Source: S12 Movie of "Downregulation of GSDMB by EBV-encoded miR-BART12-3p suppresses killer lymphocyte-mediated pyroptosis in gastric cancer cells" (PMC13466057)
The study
The authors co-culture human gastric cancer cells, with or without Epstein-Barr virus (EBV), with killer lymphocytes, and test whether EBV and its microRNAs affect whether and how the cancer cells die.

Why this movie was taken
It is one of a set comparing cancer cells in which one EBV microRNA, miR-BART12-3p, is manipulated. Here AGS-EBV cells (AGS human gastric adenocarcinoma cells infected with recombinant EBV strain M81) were transfected with a miR-BART12-3p inhibitor, then co-cultured with NK-92MI cells, a human NK cell line, at 4 NK cells per cancer cell. S11 Movie is the matching negative-control inhibitor. Single panel: transmitted-light grey image with green overlay. Green is calcein-AM, loaded into the cancer cells before co-culture; NK cells are unlabelled and grey. First-frame labels point to a green cancer cell and a grey NK cell. Methods state one image every 5 min; the printed clock runs from 0 to 6 h 40 min. Scale bar 25 µm.

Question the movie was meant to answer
When miR-BART12-3p is inhibited, what happens to EBV-positive cancer cells in contact with NK cells, when, and with what changes in shape and calcein signal?

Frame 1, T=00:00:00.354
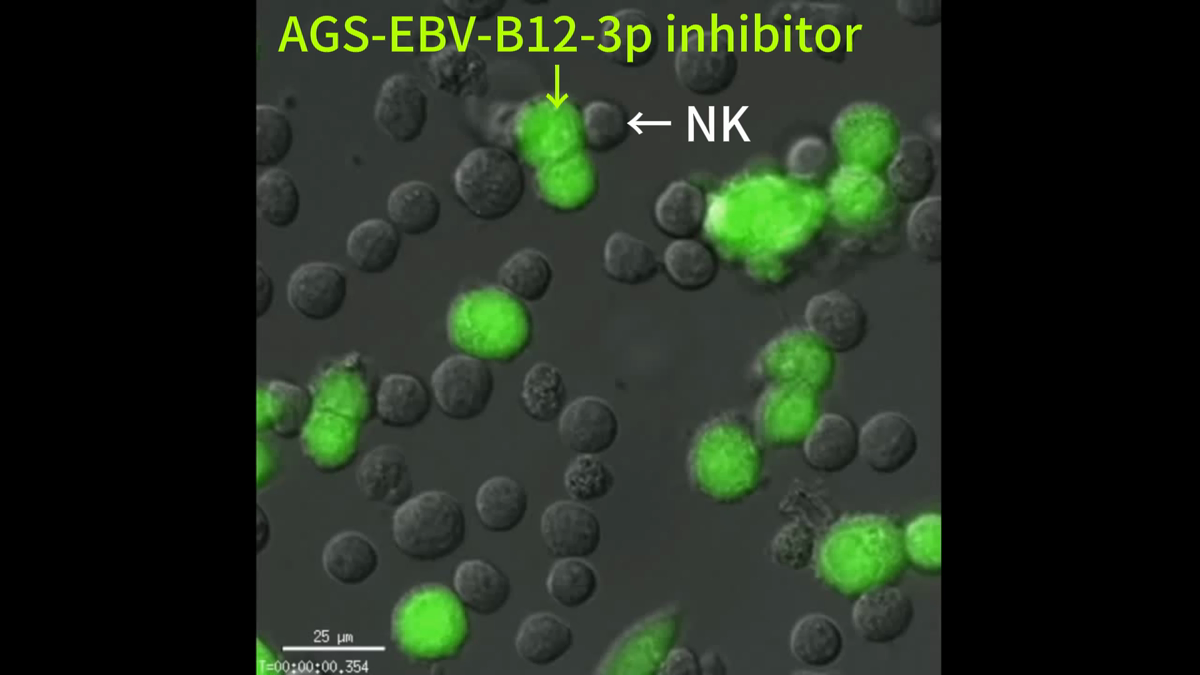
AGS-EBV gastric cancer cells and NK-92MI killers begin the co-culture with the targets' membranes largely intact. Esterases in the cancer cells convert calcein-AM into a charged dye that an unbroken plasma membrane retains, so strong signal reports cytoplasm still enclosed. Known NK killing starts at a contact synapse, where perforin admits granzymes into the target. The target may then die by apoptosis, shrinking and blebbing while holding dye for some time, or lytically, for instance through gasdermin pores, with swelling and rapid dye loss. Inhibiting miR-BART12-3p should release whatever host or viral transcripts it represses; the test is whether that changes the targets' fate, which needs comparison with the control-inhibitor movie.

Most cancer cells are rounded, singly or in pairs, probably because they were recently plated, while one remains elongated and spread. Several already touch smooth, round NK cells, including the labelled pair and a large, ragged-edged cluster, but contact alone does not show that granules have been released. No labelled cell has clearly ballooned or emptied. A few shrunken, granular unlabelled cells and a faint, ghost-like outline beside the labelled pair suggest some death before filming, though their identity is uncertain.

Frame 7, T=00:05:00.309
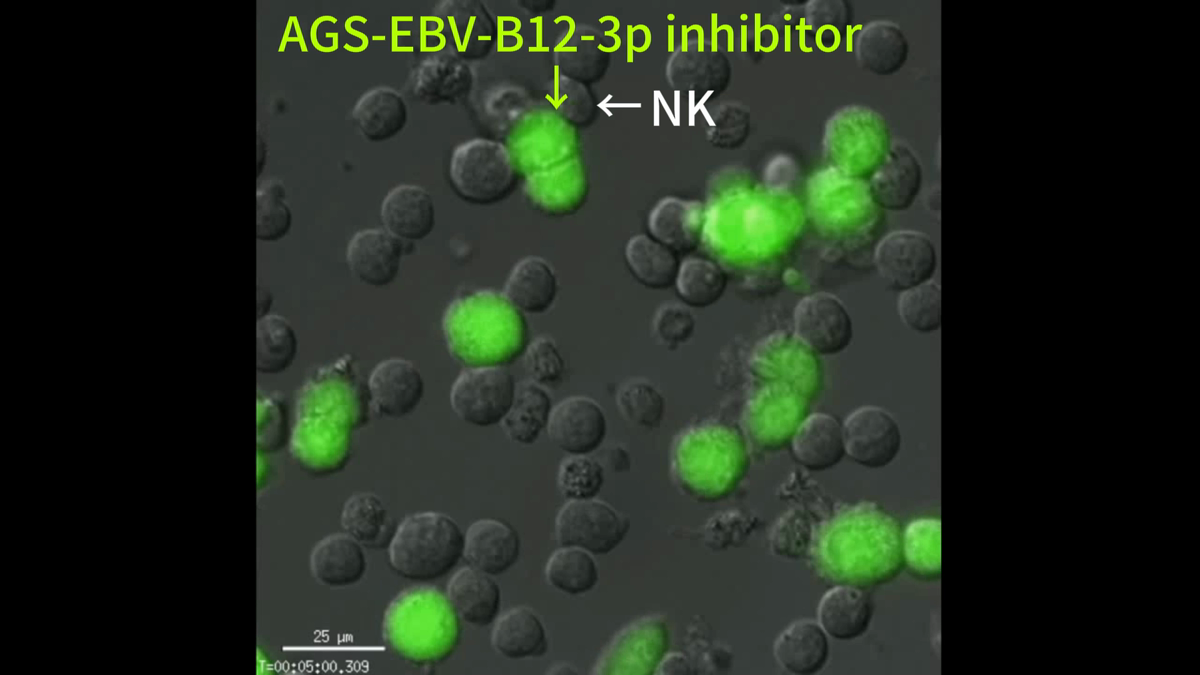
NK-92MI cells are gathering on their targets, and the large cancer-cell cluster is the first to change shape. In five minutes it has drawn in from a ragged, elongated outline to a rounder mass. Small calcein-filled lobes now project from it, one against the touching NK cell, and a separate dye-filled fragment lies below. Three NK cells now sit together on that side. This probably reflects cortical contraction and blebbing, an early response to attack, but the cluster was already irregular and partly out of focus, so cell movement could explain some of it.

The cluster keeps strong calcein, so its membrane has not failed wholesale. The labelled pair also stays bright with its NK partner still attached, and no target has emptied, so there is no lytic death yet. The broad ghost outline beside that pair is gone, which weakens my reading of it as a dead cell; it may have been an out-of-focus cell. More granular, unlabelled cells have come into view, probably drifting or settling.

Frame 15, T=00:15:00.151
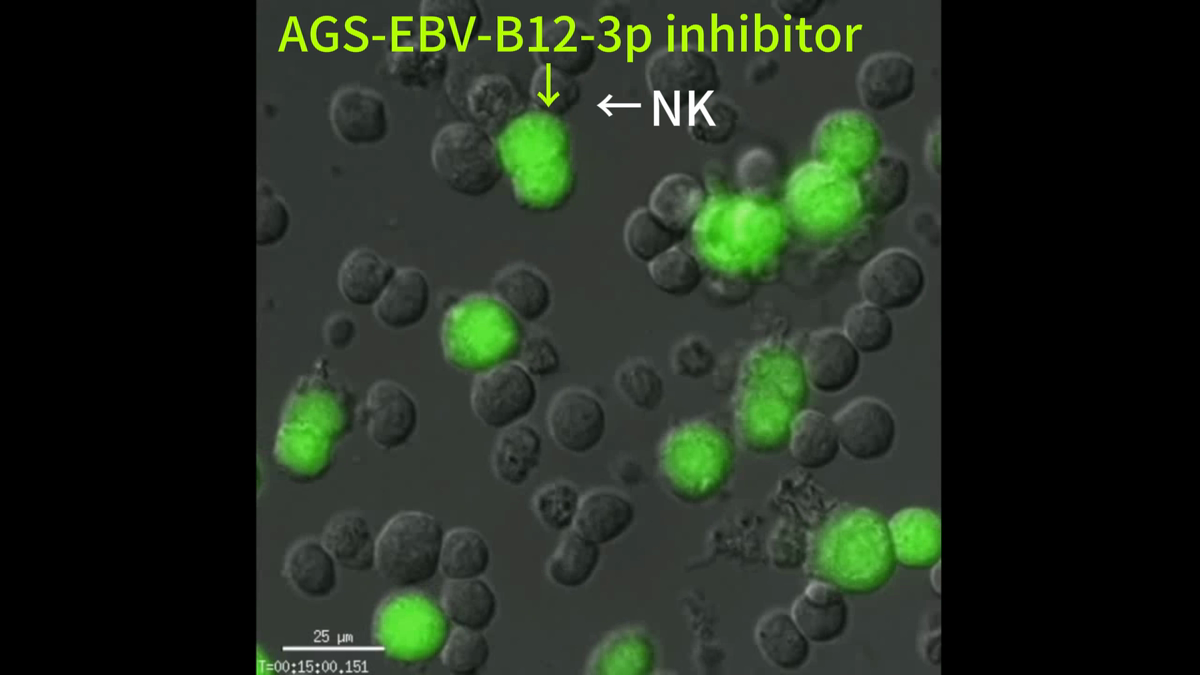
The NK cells are tightening their hold on the large cancer-cell cluster, yet its membrane still holds. The three on its flank have closed into an arc against it, and the dye-filled lobe facing one of them has gone by 10 minutes. The cluster is more compact at 15 minutes and still bright. A lobe that disappears without the body dimming suggests a reversible bleb pulled back by actomyosin, though it may have pinched off or moved out of focus; the nearby fragment has gone too. This weakens my reading of those lobes as an early response to attack, since living, rounding cells also bleb.

A clear round, vesicle-like structure appears on another NK-contacted pair at 10 minutes and is no longer distinct at 15, without obvious dye loss. The elongated cell now looks shorter, probably from retracting its adhesions, though the frame edge cuts it off. The labelled pair remains bright with NK cells attached. Ten more minutes of contact have therefore not produced visible lytic death; any lethal signalling is still hidden.

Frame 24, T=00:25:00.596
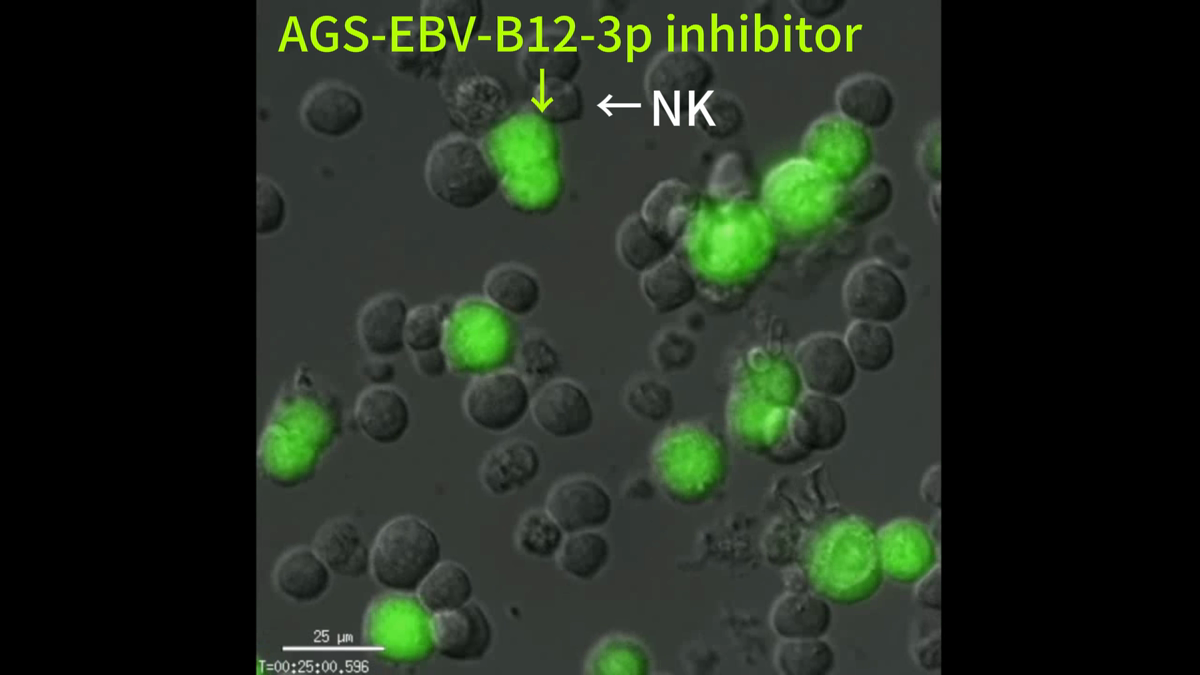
The NK-92MI cells are moving from loose contact to firm conjugation, recruiting neighbours and changing shape against targets that still hold their calcein. By 20 minutes, NK cells flatten along the flank of the central-right cancer-cell pair, and one presses into or over its lower cell. Two free NK cells have also moved toward the single round target, the nearer one touching it by 25 minutes. On the large cluster, one NK cell tapers and another pushes a lobe toward the target. Such spreading fits adhesion through integrins such as LFA-1 and actin-driven synapse formation, known from other NK work, but granule release is not visible here.

The cluster has become nearly spherical and stays bright, so it is rounding without swelling or leaking. A clear, ring-edged vesicle now sits on the central-right pair, possibly a bleb lacking much dye. The lower-right target shows an inner ring, perhaps a vacuole, its nucleus or an overlying bleb. Neither cell empties, so these are at most early signs of injury, and no target has visibly lysed.

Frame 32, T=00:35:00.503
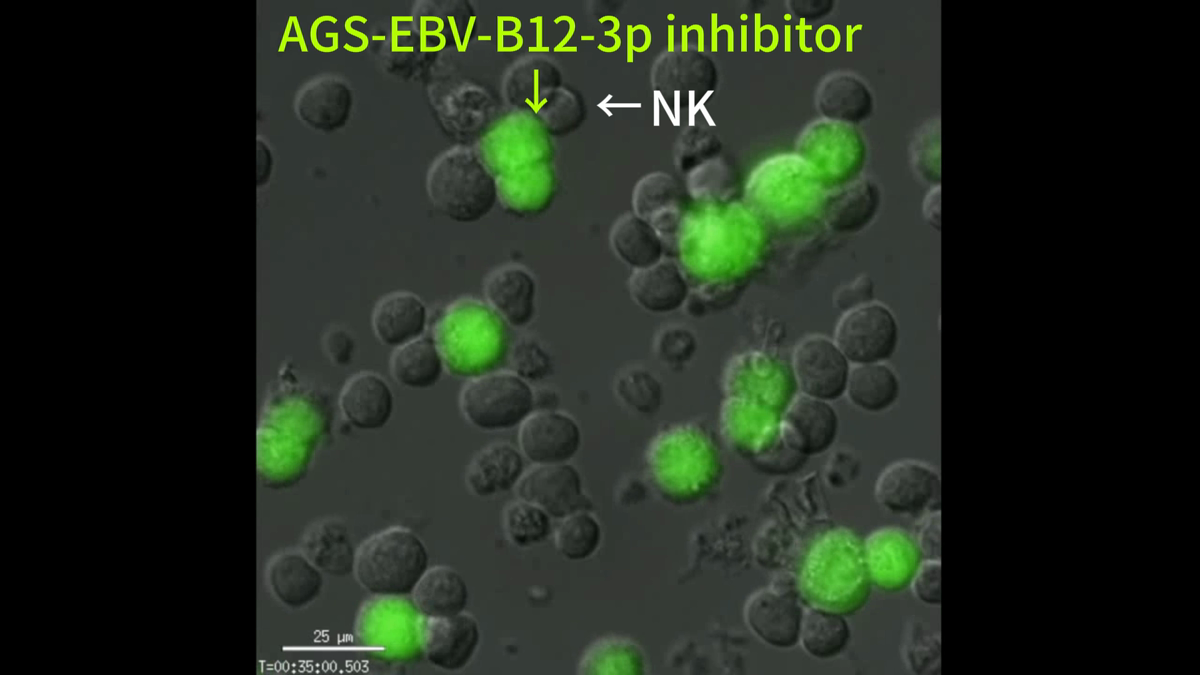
The NK-92MI cells are keeping and rearranging their contacts, while every followed cancer cell still retains calcein after 35 minutes. Beside the single round target at centre-left, two NK cells now sit snugly on one flank, and other NK cells link into a chain below it. On the large cluster, the tapered NK cell has rounded by 30 minutes without letting go, so its earlier shape was probably a passing phase of crawling or probing rather than a fixed synapse.

The lower-right cell keeps its inner ring, which bright puncta now trace as a dotted outline through 30 and 35 minutes, while two NK cells sit against its underside. A lasting outline with vesicles around it fits the edge of the nucleus or a large vacuole better than a brief bleb, so it need not mean injury. The central-right pair keeps its ring-edged vesicle without emptying, so that bleb-like structure has not led to rapid lysis.

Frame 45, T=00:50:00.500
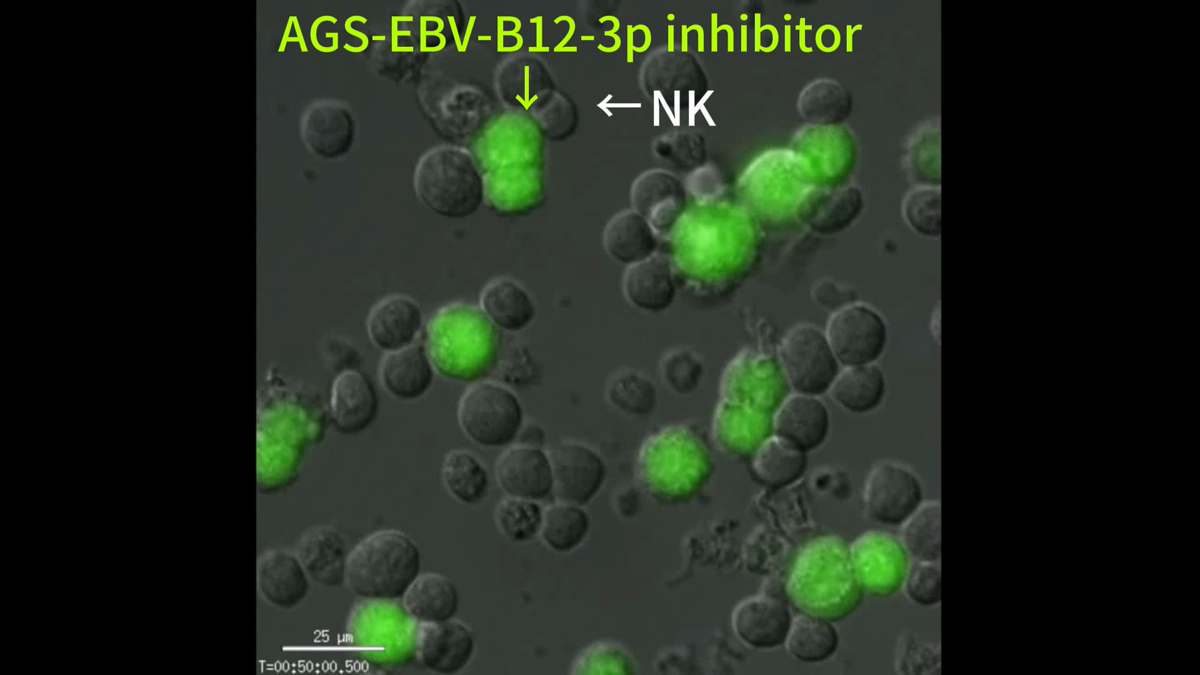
The NK-92MI cells are holding their conjugates while still changing grip, and the followed targets keep their calcein through 50 minutes, so sustained contact has not yet caused gross membrane failure. On the central-right pair, the NK cell that overlapped the lower target shifts to its underside between 40 and 50 minutes, yet both targets remain filled. The ring-edged vesicle on the upper cell is fainter at 40 minutes but still there at 50. A bleb-like structure that lasts this long without dye loss does not mark imminent lysis.

The left-edge cancer cell has put out a small dye-filled lobe on its NK-facing side since 40 minutes. This is probably a bleb enclosed by intact membrane, but the neighbouring NK cell has not clearly formed a tight contact there. The large cluster stays compact and bright inside its NK arc, with a small clear-rimmed body at the interface whose origin is uncertain. Perforin or granzyme delivery may be under way, but nothing here shows it.

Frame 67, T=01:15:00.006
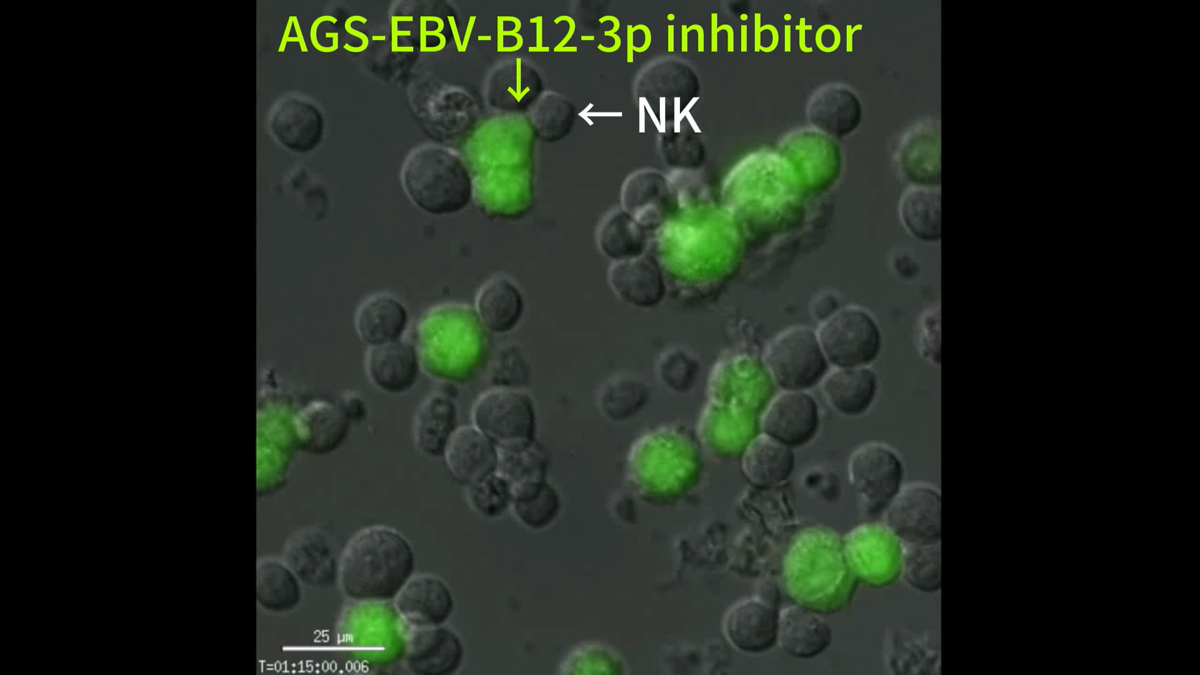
The NK-92MI cells keep engaging their targets and bunching with one another, but no followed cancer cell has emptied by 75 minutes. At the left edge, an NK cell reaches the target's lobed side by 55 minutes and stays pressed against it, a firm contact that was missing before. The arc on the large cluster also persists, with the small clear-rimmed body still between NK cell and target. A pale, unlabelled rounded cell on the target's upper side looks irregular where it overlaps the target's edge by 75 minutes, but the target stays filled.

The ring-edged structure on the upper cell of the central-right pair is distinct from 60 to 75 minutes, so it has lasted without lysis. Modest dimming in several targets, including the labelled pair, is more likely bleaching or slow dye loss than abrupt rupture.

Below the single round target, NK cells compact into a clump without a labelled target, as NK-92 cells do in culture. One turns granular, possibly from stress or from overlap.

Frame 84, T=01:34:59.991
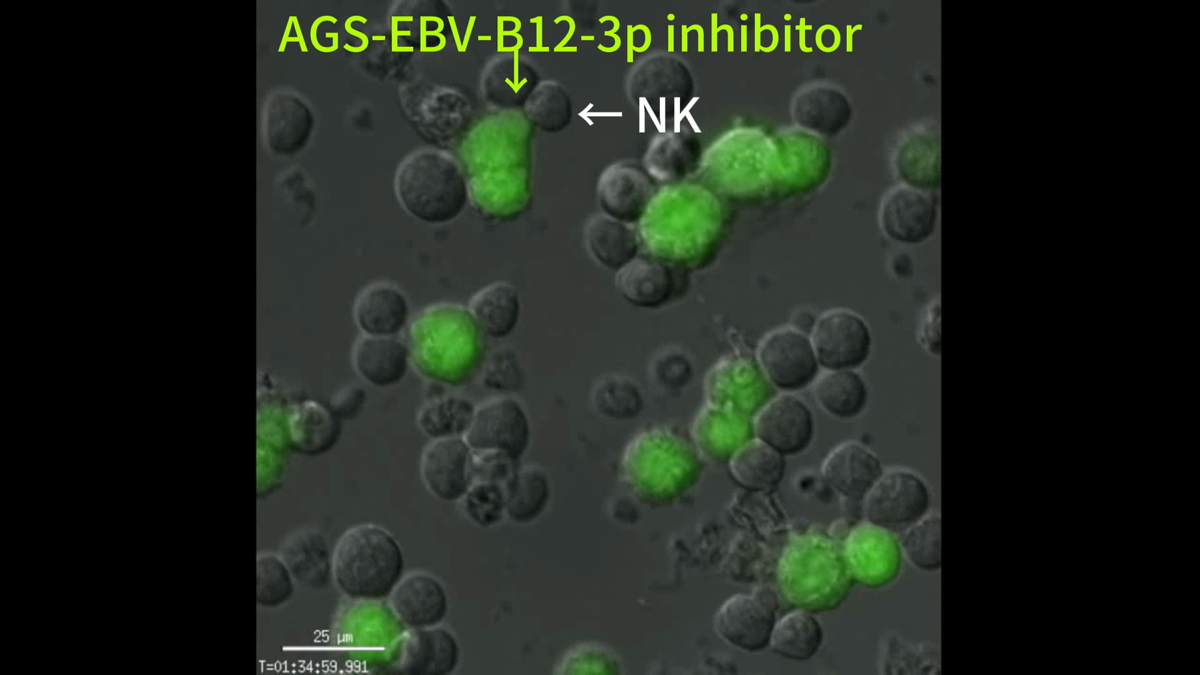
The NK-92MI cells are closing further around the large cancer-cell cluster while the cancer cells rework their own shapes, and every followed target still holds calcein at 95 minutes. The NK arc extends as its lowest member works around the rounded target's underside by 90 minutes. The pale cell on the target's upper side comes into clearer focus as a rounded, unlabelled body, probably another NK cell.

In the same cluster, the middle cancer cell lengthens against its neighbour by 85 minutes, and the ragged skirt along its flank is largely gone by 95. Retraction of a thin lamella or adhesions would explain this, though a focal shift may contribute. Small knobs on its upper surface could be blebs, without swelling or emptying.

The lower-right target gains small projections along its upper edge, possibly early blebbing. With dye retained, these changes fit living-cell remodelling or pre-lytic injury; they do not yet show death.

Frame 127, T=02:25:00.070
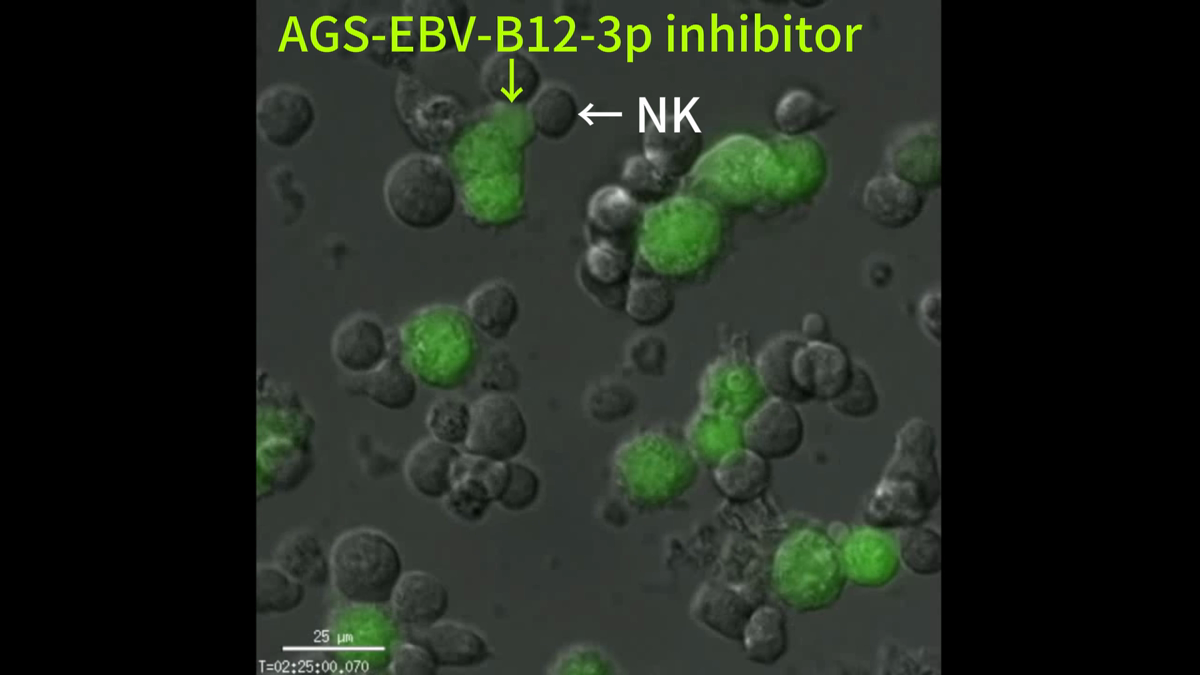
The NK-92MI cells keep attacking, and two targets now show more definite changes at their NK contacts. In the labelled pair, the end facing the NK cell has paled since about 110 minutes and now forms a smooth, dim lobe, while the rest stays filled. This is probably a bleb, with membrane lifted off the cortex around thin cytoplasm. It persists, unlike the earlier lobes, and could reflect local perforin injury, but the retained dye argues against rupture.

The left-edge target changes faster. Between 125 and 135 minutes its NK-facing side becomes broad and ragged, and its calcein turns patchy and dimmer. This is the best candidate so far for injury progressing toward death, although an overlying NK cell and the frame edge obscure it.

Around the large cluster, an NK cell detaches from the arc's lower end, crawls beneath the target and rejoins. That target stays whole. Mild dimming across several cells still fits bleaching or slow leakage.

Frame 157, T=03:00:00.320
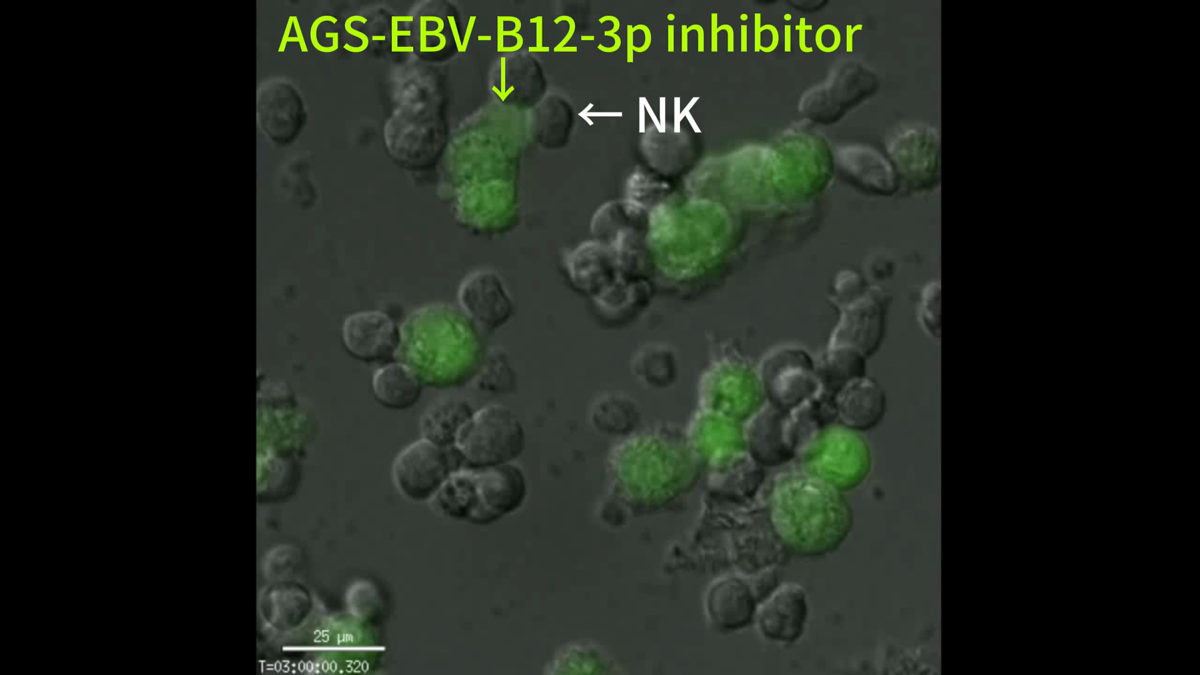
The NK-92MI cells are linking targets into larger conjugates. Between 145 and 160 minutes the lower-right cancer-cell pair, with NK cells attached, swings up toward the central-right pair, and NK cells then fill the gap between them. The cancer cells stay round as they move, so NK traction and cell-cell adhesion probably pull them passively, with drift contributing. Both targets still hold calcein, so crowding alone has not caused lysis.

The middle cell of the large cluster changes more. It has a crisp edge at 155 minutes but grows paler, and by 180 its outline is hazy, with dim signal spreading toward its neighbour. This could be early swelling and dye dilution, but a focal shift could blur it in one frame. The granular cell left of the central-right pair also gains a thin, smooth, dim rim facing that pair from about 170 minutes, perhaps the start of a bleb.

In the labelled pair, the NK-facing lobe persists and the adjoining cell dims more than its partner, strengthening the case for local injury. The left-edge target stays ragged and patchy but has not emptied, so any injury there is slow.

